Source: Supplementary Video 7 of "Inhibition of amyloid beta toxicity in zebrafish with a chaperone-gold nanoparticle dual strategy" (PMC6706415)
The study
The authors make gold nanoparticles about 5 nm in size coated with the milk protein beta-casein (βCas AuNPs) and test them against amyloid beta (Aβ) injected into the brains of zebrafish larvae and adults, using behaviour, histology and biochemical assays.

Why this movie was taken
It demonstrates a method, how βCas AuNPs are given to adult fish. A 10-month-old zebrafish, anaesthetised with ice-chilled tricaine, is injected behind the eye (retro-orbital, 7 o'clock position) through a sharp glass capillary needle; the stated dose is 1 µL of 0.5 mM at 20 psi. Single colour view of the head and eye, with the needle; no fluorescent marker is stated. The nanoparticle solution is described as wine red when synthesised. The paper does not say whether this fish also received Aβ. Strain for the adults is presumably AB wild type. Frame interval, playback speed and scale are not given.

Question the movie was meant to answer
How is the injection at the eye carried out, and what can be seen at the needle, eye and surrounding tissue while it is done?

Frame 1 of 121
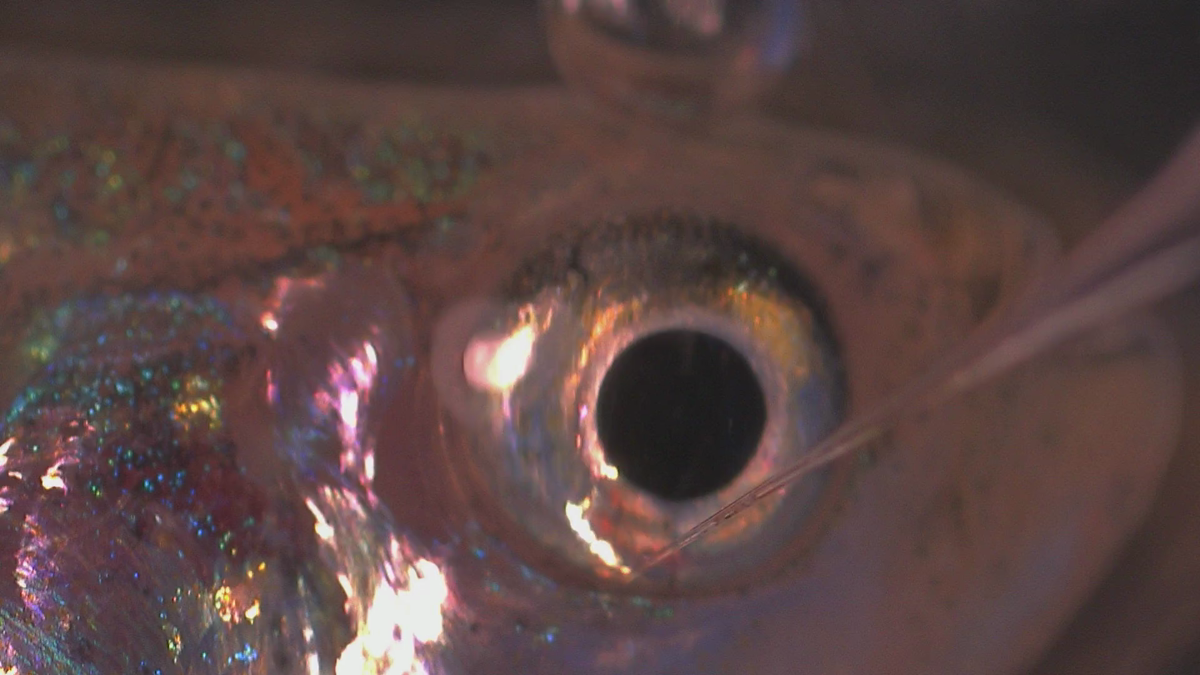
This is the head of an anaesthetised adult zebrafish in side view, snout pointing toward the needle. The iris gleams because its iridophores hold stacked guanine crystals that reflect light, while melanophores darken its dorsal rim. The pupil is black because the retina and its pigmented epithelium absorb the light passing through the clear lens. Iridophores also silver the gill cover behind the eye.

Behind the globe lies a richly vascularised space. In other zebrafish work, retro-orbital injection there delivers material into the bloodstream, and the beating heart then spreads it through gills, body and brain. The experiment uses this route to give casein-coated gold particles systemically; to act on brain Aβ they would then have to cross the blood–brain barrier, which this movie cannot test.

At this moment the capillary crosses in front of the lower iris, its tip at the ventral edge of the eye, close to the stated 7 o'clock site. Whether it has pierced tissue is unclear, and no wine-red bolus is evident. The globe is round and the pupil clear, with no obvious bleeding or collapse. Reddish tissue in the ventral iris near the tip is probably blood showing through or pigment, so it serves as the baseline against which any injected colour must be judged.

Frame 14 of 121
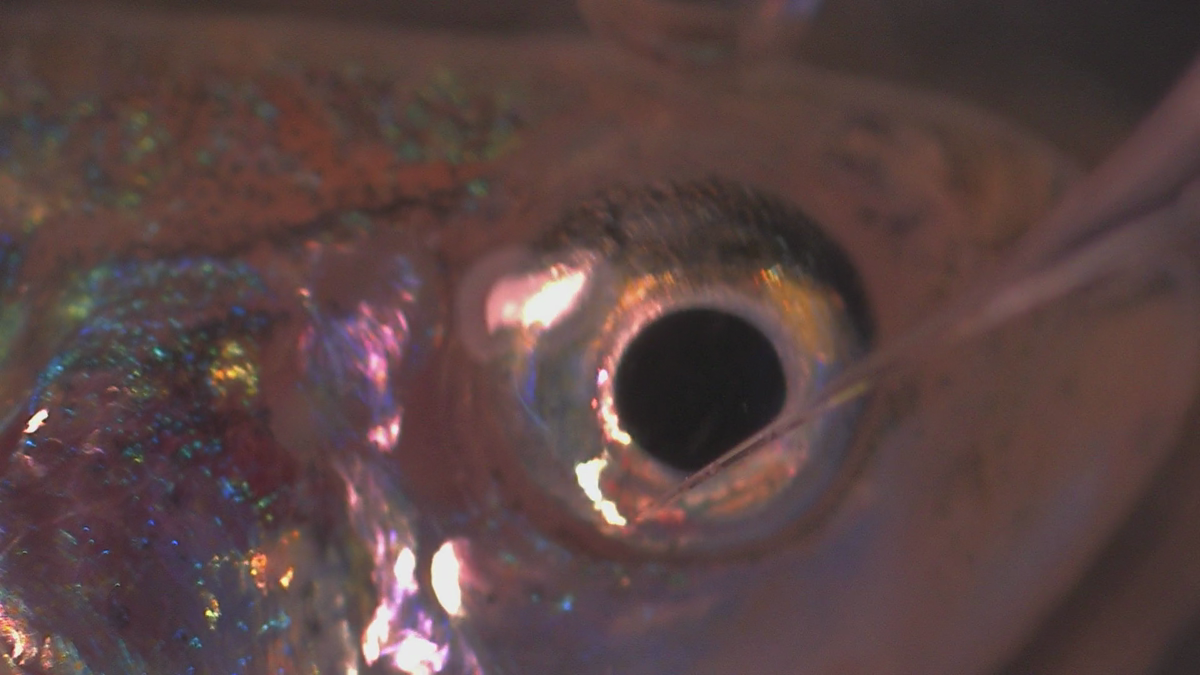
The anaesthetised head is carried dorsally and snoutward, and partway through the interval the globe begins to sink within it; there is no clear sign yet that solution has entered the tissue. At first eye, gill cover and head rise together by about a tenth of a pupil width, as one passively moved piece. The head then holds nearly still while the pupil drops back ventrally by a similar amount and more of the melanophore-rich dorsal rim comes into view. That points to the globe rolling in its socket, probably under contact with the capillary. In the last steps head and eye move dorsally and snoutward again, the pupil lagging behind the head. Tricaine blocks voltage-gated sodium channels, mainly neural ones in zebrafish larvae (PMC4121177), so a handled or pushed fish is likelier than an active eye movement.

The needle now overlaps the lower pupil margin, with its tip still over the ventral iris; penetration remains unproven. The reddish, striped patch dulls slightly as the eye turns and does not spread, which favours native blood or pigment over injected gold. The globe keeps its shape, with no evident haemorrhage.

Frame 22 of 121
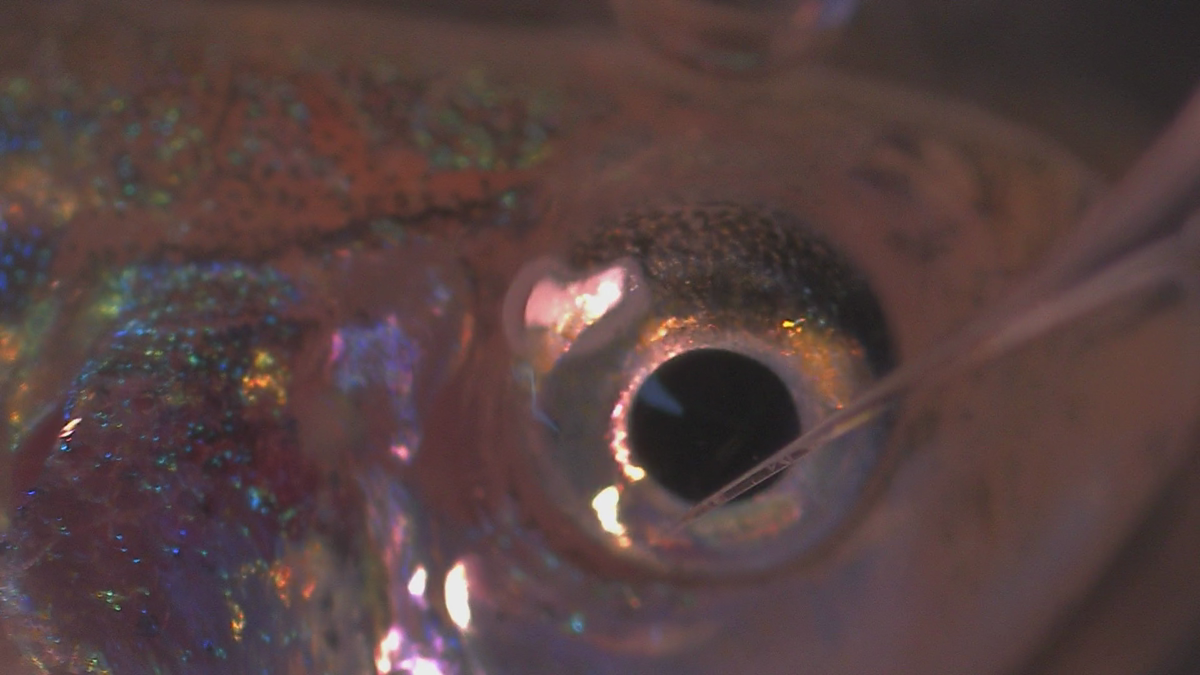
The globe keeps rolling ventrally in its socket. The pupil sinks about three times as far as the gill cover and head line, its vertical width narrows slightly, and more melanophore-covered dorsal eye comes into view. A head roll alone should carry its surroundings more nearly along, so most of this is globe rotation, with a smaller ventral and snoutward shift of the head. Passive rotation under the capillary's contact would need no eye-muscle activity.

The reddish ventral iris becomes duller and narrower instead of spreading. Changed viewing angle on reflective iridophores and underlying blood or pigment probably explains this, weakening the case for injected gold. The pale wedge appearing in the pupil is probably a corneal reflection rather than lens clouding.

The capillary still crosses the lower pupil margin, its tip over the ventral iris. A purplish cast covers gill cover, orbit and needle in one frame of this interval and is gone in the next; a gold solution could not clear so fast, so it is a colour flicker of the recording. No bolus, bleeding, swelling or dent in the globe marks entry, so retro-orbital delivery remains unshown.

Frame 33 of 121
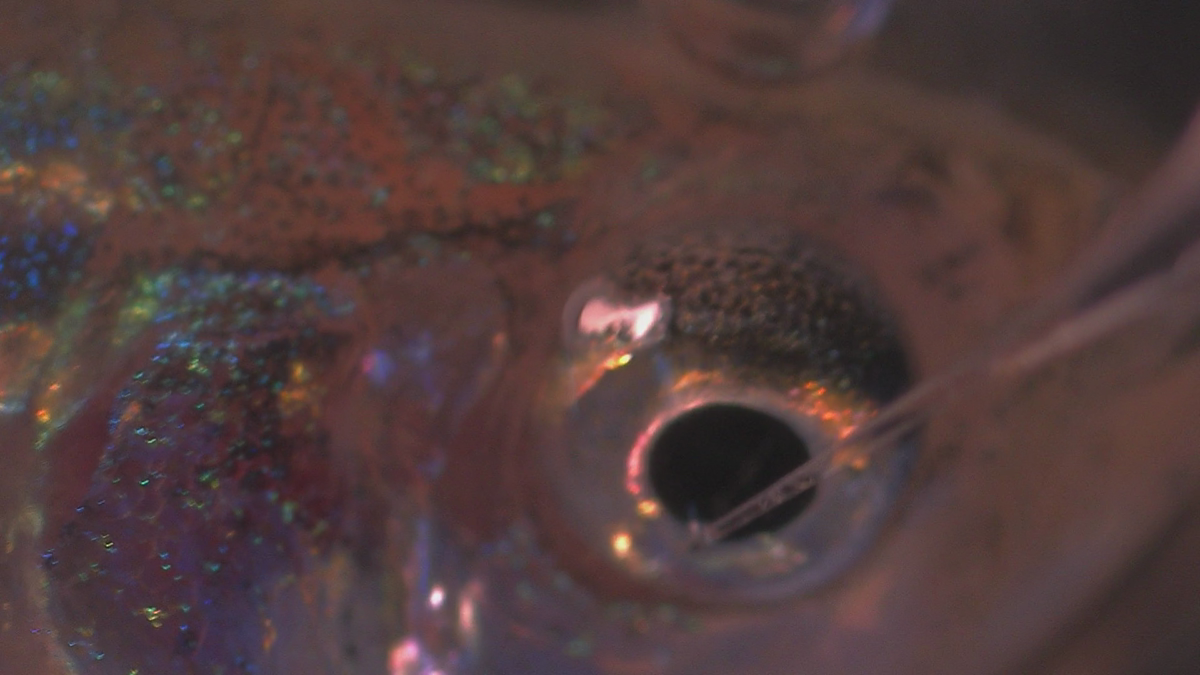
The globe is rolling further downward in its socket, most likely because the capillary is now pressing on it. The pupil drops farther than the eye rim and gill cover, in quick jerks early in the interval and then more gently, and the melanophore-covered dorsal surface turns into view. Because the head moves less, this favours globe rotation over head roll alone. Under tricaine, the relaxed eye muscles probably offer little resistance. The pupil flattens vertically but keeps its width, as a tilted circle would, so iris constriction is unlikely.

The tip now lies near the lower pupil margin, where a small pale glint appears late in the interval. It could be a dimpled cornea or wet surface at the point of contact, but it does not prove penetration. The pale wedge slides off the pupil onto the upper iris, supporting a surface reflection over lens clouding. The reddish ventral patch has nearly faded, and no wine-red solution, bleeding or collapse appears.

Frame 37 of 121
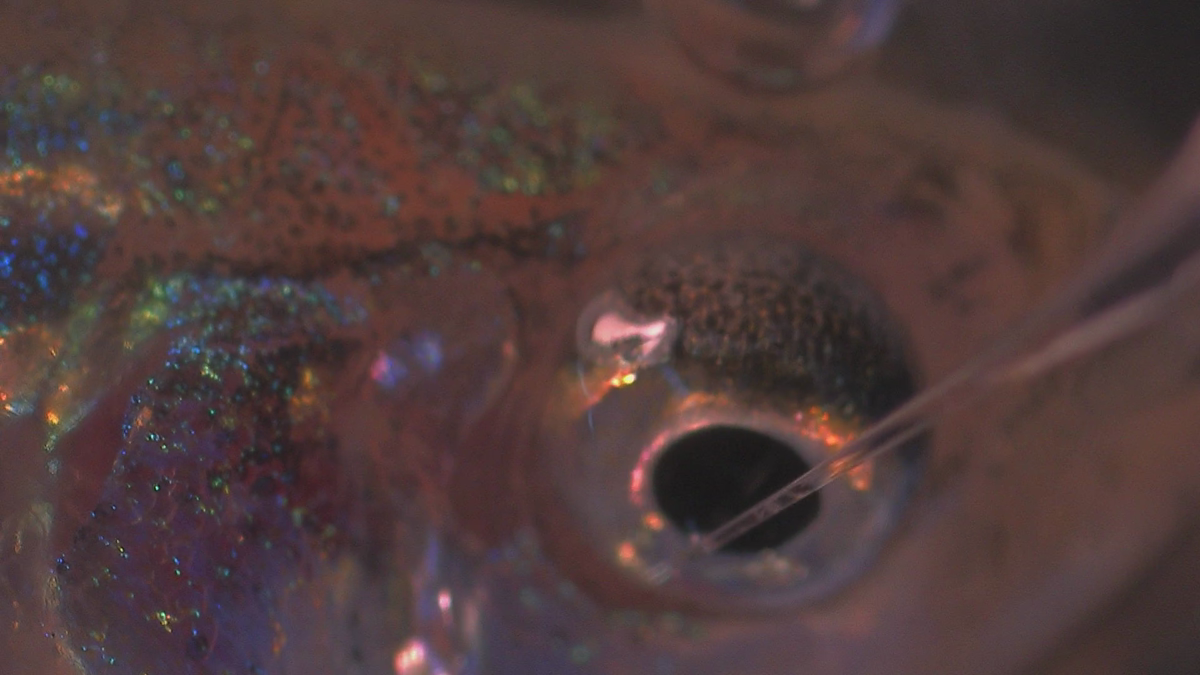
The globe goes on rolling ventrally at about the same pace, so the capillary is probably still loading it. Over these few frames the pupil drops by about a tenth of its width, more than twice as far as the gill cover, and narrows further from top to bottom, with dorsal rim, pupil and ventral rim moving largely together. There is little sign yet that tension in the orbital tissues and relaxed eye muscles has balanced the push. The head drifts slightly toward the snout as well.

The capillary may now be entering the eye surface, because a faint pale streak becomes visible on the ventral iris just beyond the glint, in line with the shaft. The glint keeps beside the tip as the pupil margin sinks, as a dimple or fluid rim at the contact would. If it marks the corneal entry point, the streak could be the fine tip seen through transparent cornea. A stretched corneal fold or a reflection of the needle would look similar, so penetration is only a possibility.

The pupil stays dark and the globe does not collapse, and no wine-red plume or bleeding appears, so delivery remains unshown.

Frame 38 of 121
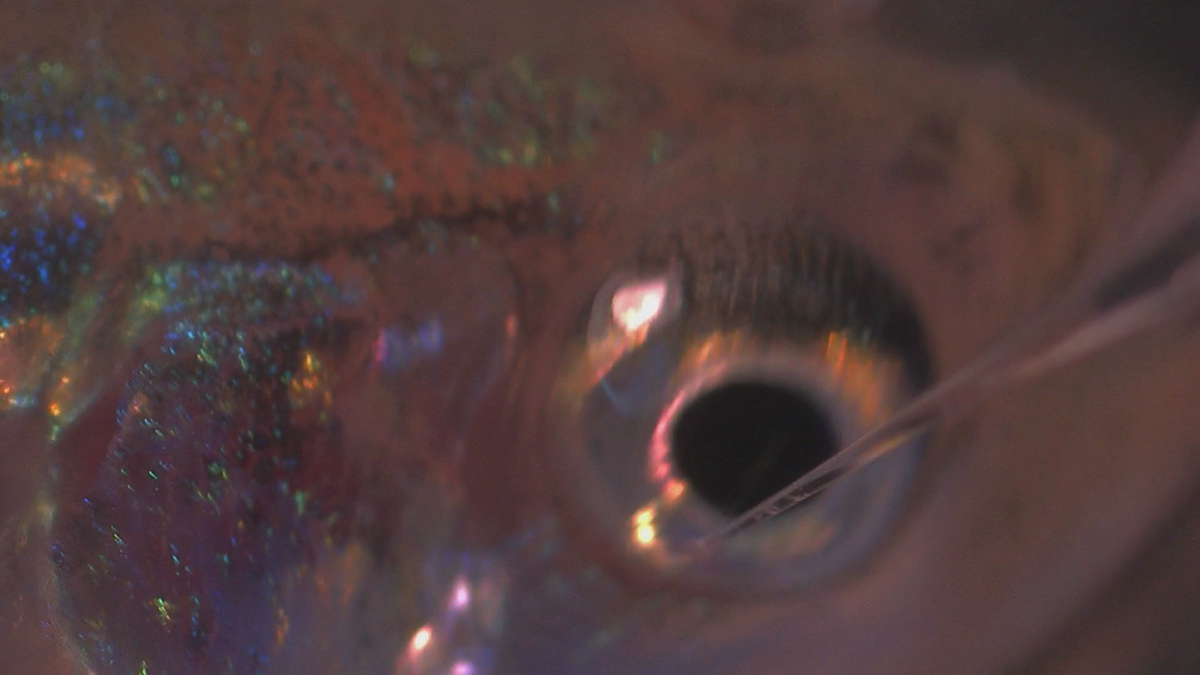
The globe is springing back, undoing part of its earlier downward roll within a single frame step. The pupil jumps dorsally and slightly toward the snout, less of the melanophore-covered dorsal surface shows, and the pupil looks a little rounder. The dorsal pigment and iridophore glints smear into vertical streaks while gill-cover spots stay sharper and shift less, so the eye itself is moving fast.

Meanwhile the capillary tip stays almost in place, leaving it farther ventral of the pupil. A sudden release of load fits best: stretched orbital tissue and passive eye muscles would recoil elastically once the tip either broke through the tough cornea or sclera or slipped across its surface. The pale glint at the tip fades, which fits either event, though motion blur could also hide it. An eye-muscle twitch is less likely under tricaine.

The globe stays full, and no wine-red bolus or bleeding appears, so piercing is more plausible than before but delivery remains unshown.

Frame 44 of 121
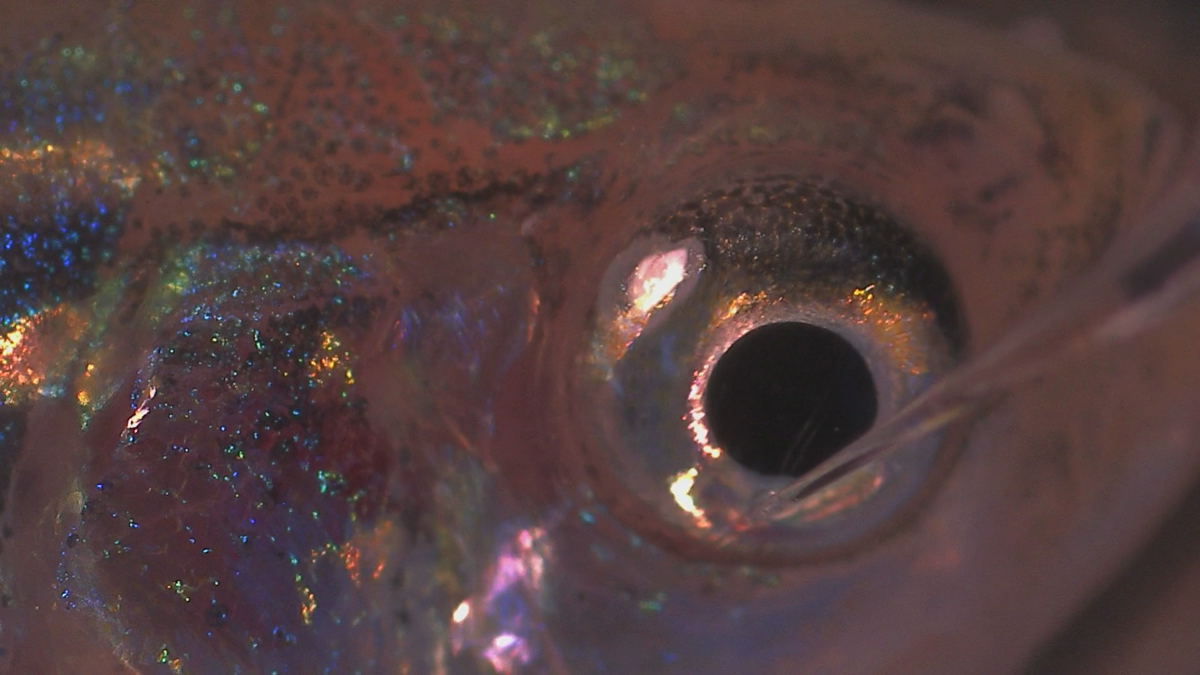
The globe continues to recoil toward its resting orientation as the load from the capillary eases. The pupil rises within the eye and becomes rounder, quickly at first and then more slowly, while the melanophore-covered dorsal surface narrows. Relaxed eye muscles and orbital connective tissue probably act as passive springs here.

The head and gill cover also move toward the snout and dorsally, in jerky steps, so much of the pupil's displacement is whole-head movement. The tip appears to back along its own axis in the same direction. This fits the fish following a partly withdrawn needle, or being drawn by a tip caught in tissue. Partial withdrawal makes simple unloading a further explanation for the recoil, weakening my earlier leaning toward piercing.

The reddish ventral iris reappears as the eye turns back, supporting native blood or pigment seen at a favourable angle. The globe stays full, with no spreading wine-red bolus or bleeding, so delivery remains unshown.

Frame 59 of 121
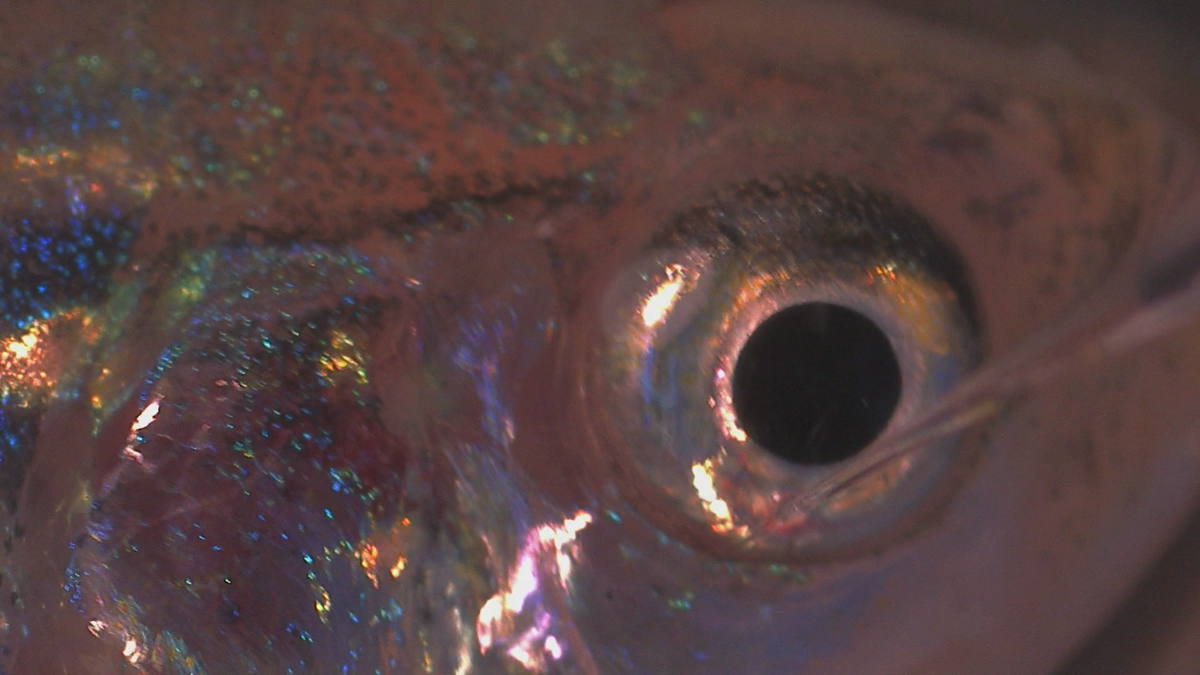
The globe keeps easing back toward its resting orientation. The pupil rises slowly, with a small late step, and becomes nearly round as the eye faces the viewer more directly. The head also shifts slightly toward the snout, so passive recoil of the orbital tissue and whole-head movement both contribute.

The capillary clears most of the pupil margin, but its tip stays over the ventral iris. A small glint now sits beside the end of the shaft, on the eye surface, and a fine line appears to continue past it toward the reddish patch. The tip may therefore lie beneath clear cornea, with the glint on tissue dented near an entry point, although a tip resting on a wet surface would look similar.

The reddish patch becomes more vivid and compact beside the tip. Because it was present at the start and faded and returned with eye rotation, native iris blood or pigment remains likeliest; a tiny bleed or trace of injected gold is possible. It does not spread into a plume, and the globe stays full, so delivery remains unshown.

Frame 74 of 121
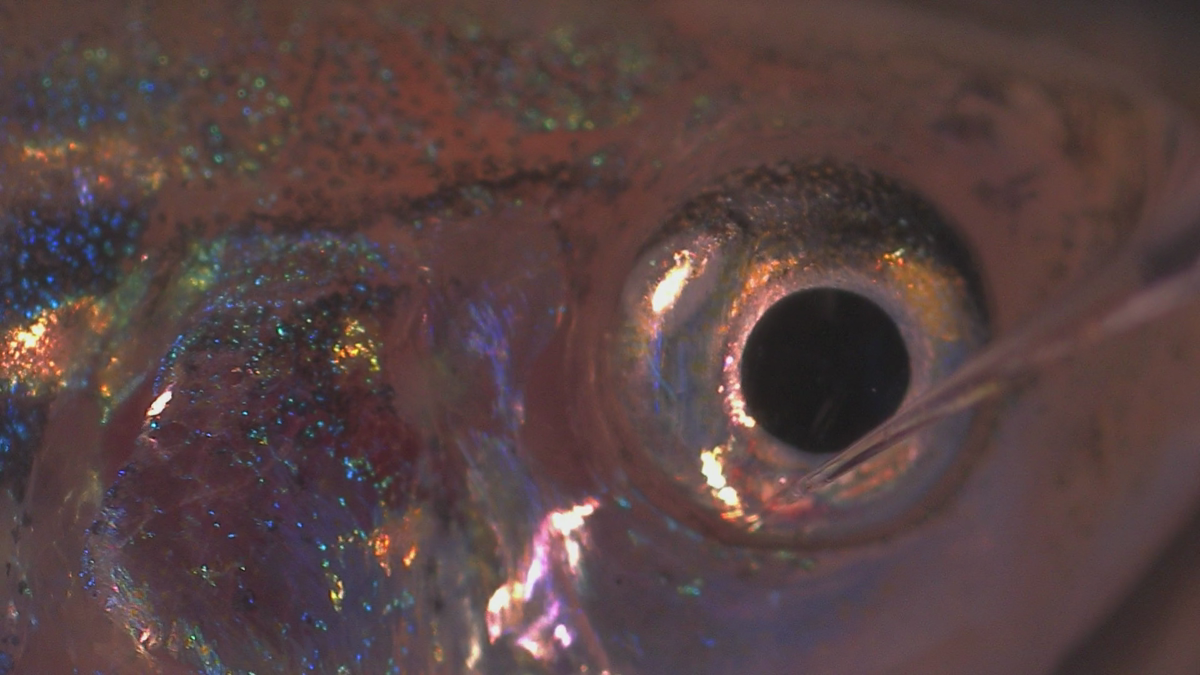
The capillary now slides back and forth along its axis without turning the globe. A fine line advances past the pale glint and the reddish patch to the ventral-posterior rim, near 7 o'clock, then retreats until the tip lies beside the reddish patch. Earlier, a push probably rolled the eye downward; now the pupil stays round and dark and holds its place within the iris. At the deepest point the wide shaft appears to end in a small cone with the finer line continuing beyond it, as if glass were seen through dented or pierced cornea. The tip may therefore have passed the tough cornea and be meeting softer tissue or fluid, although sliding across wet cornea would look similar.

The pale patch at the posterior eye edge has been there since the start and only changes outline as the eye tilts, so it is a lamp reflection on curved wet surface and says nothing about tissue buckling. The slight snoutward, dorsal shift is passive: gill cover and eye move together.

The shaft looks darker at the end, possibly from solution in its lumen but equally from refraction at a new angle. The reddish patch shows no lasting spread and the globe stays full, so neither delivery nor bleeding is evident.

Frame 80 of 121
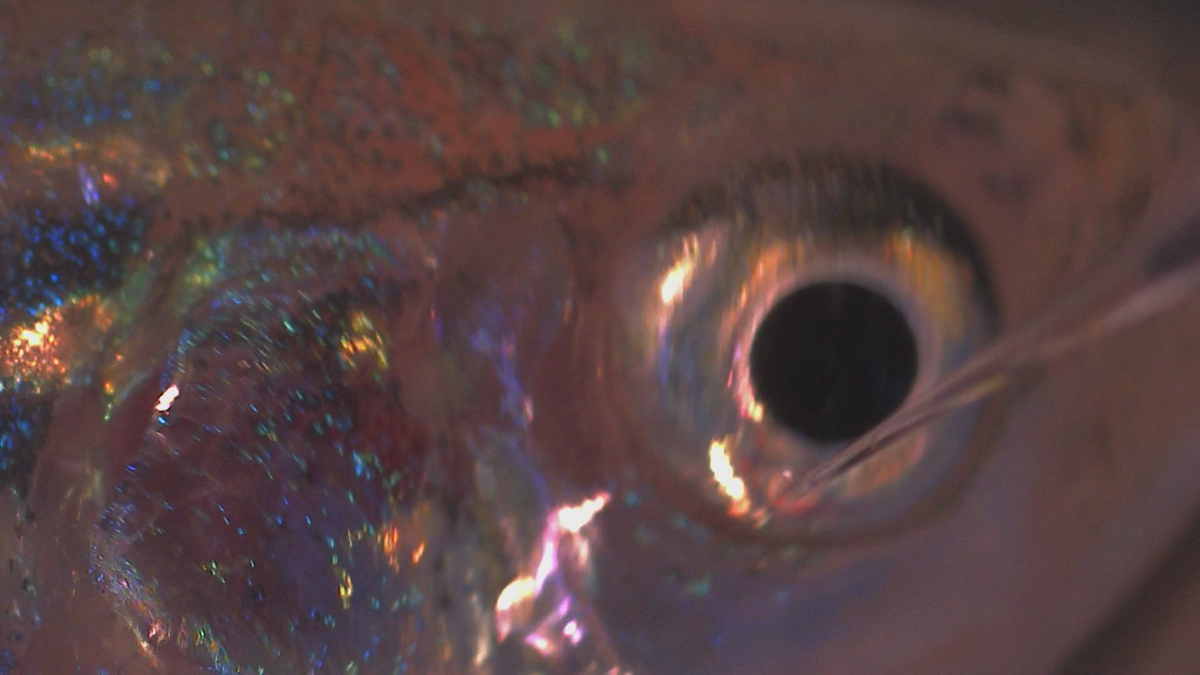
The globe again yields to the capillary, rolling slightly ventrally and then recoiling. The pupil first drops a little and more melanophore-covered dorsal eye turns into view. It then eases partly back before jumping dorsally past its starting position in the final step. Passive stretch and release of relaxed eye muscles and orbital tissue probably explain this smaller cycle, so the eye is not as mechanically uncoupled from the needle as I suggested, which weakens that argument for penetration.

In the final jump the dorsal pigment smears vertically while the ventral eye near the tip stays sharper. The tip might be restraining tissue there, although curvature and fixed surface reflections could give the same pattern. Gill-cover spots also streak and shift toward the snout, so the head moves too. Handling is likelier than a twitch under tricaine, but neither is excluded.

The pupil stays round and dark and the globe full. The reddish patch shows no sustained spread, so neither delivery nor bleeding is established.

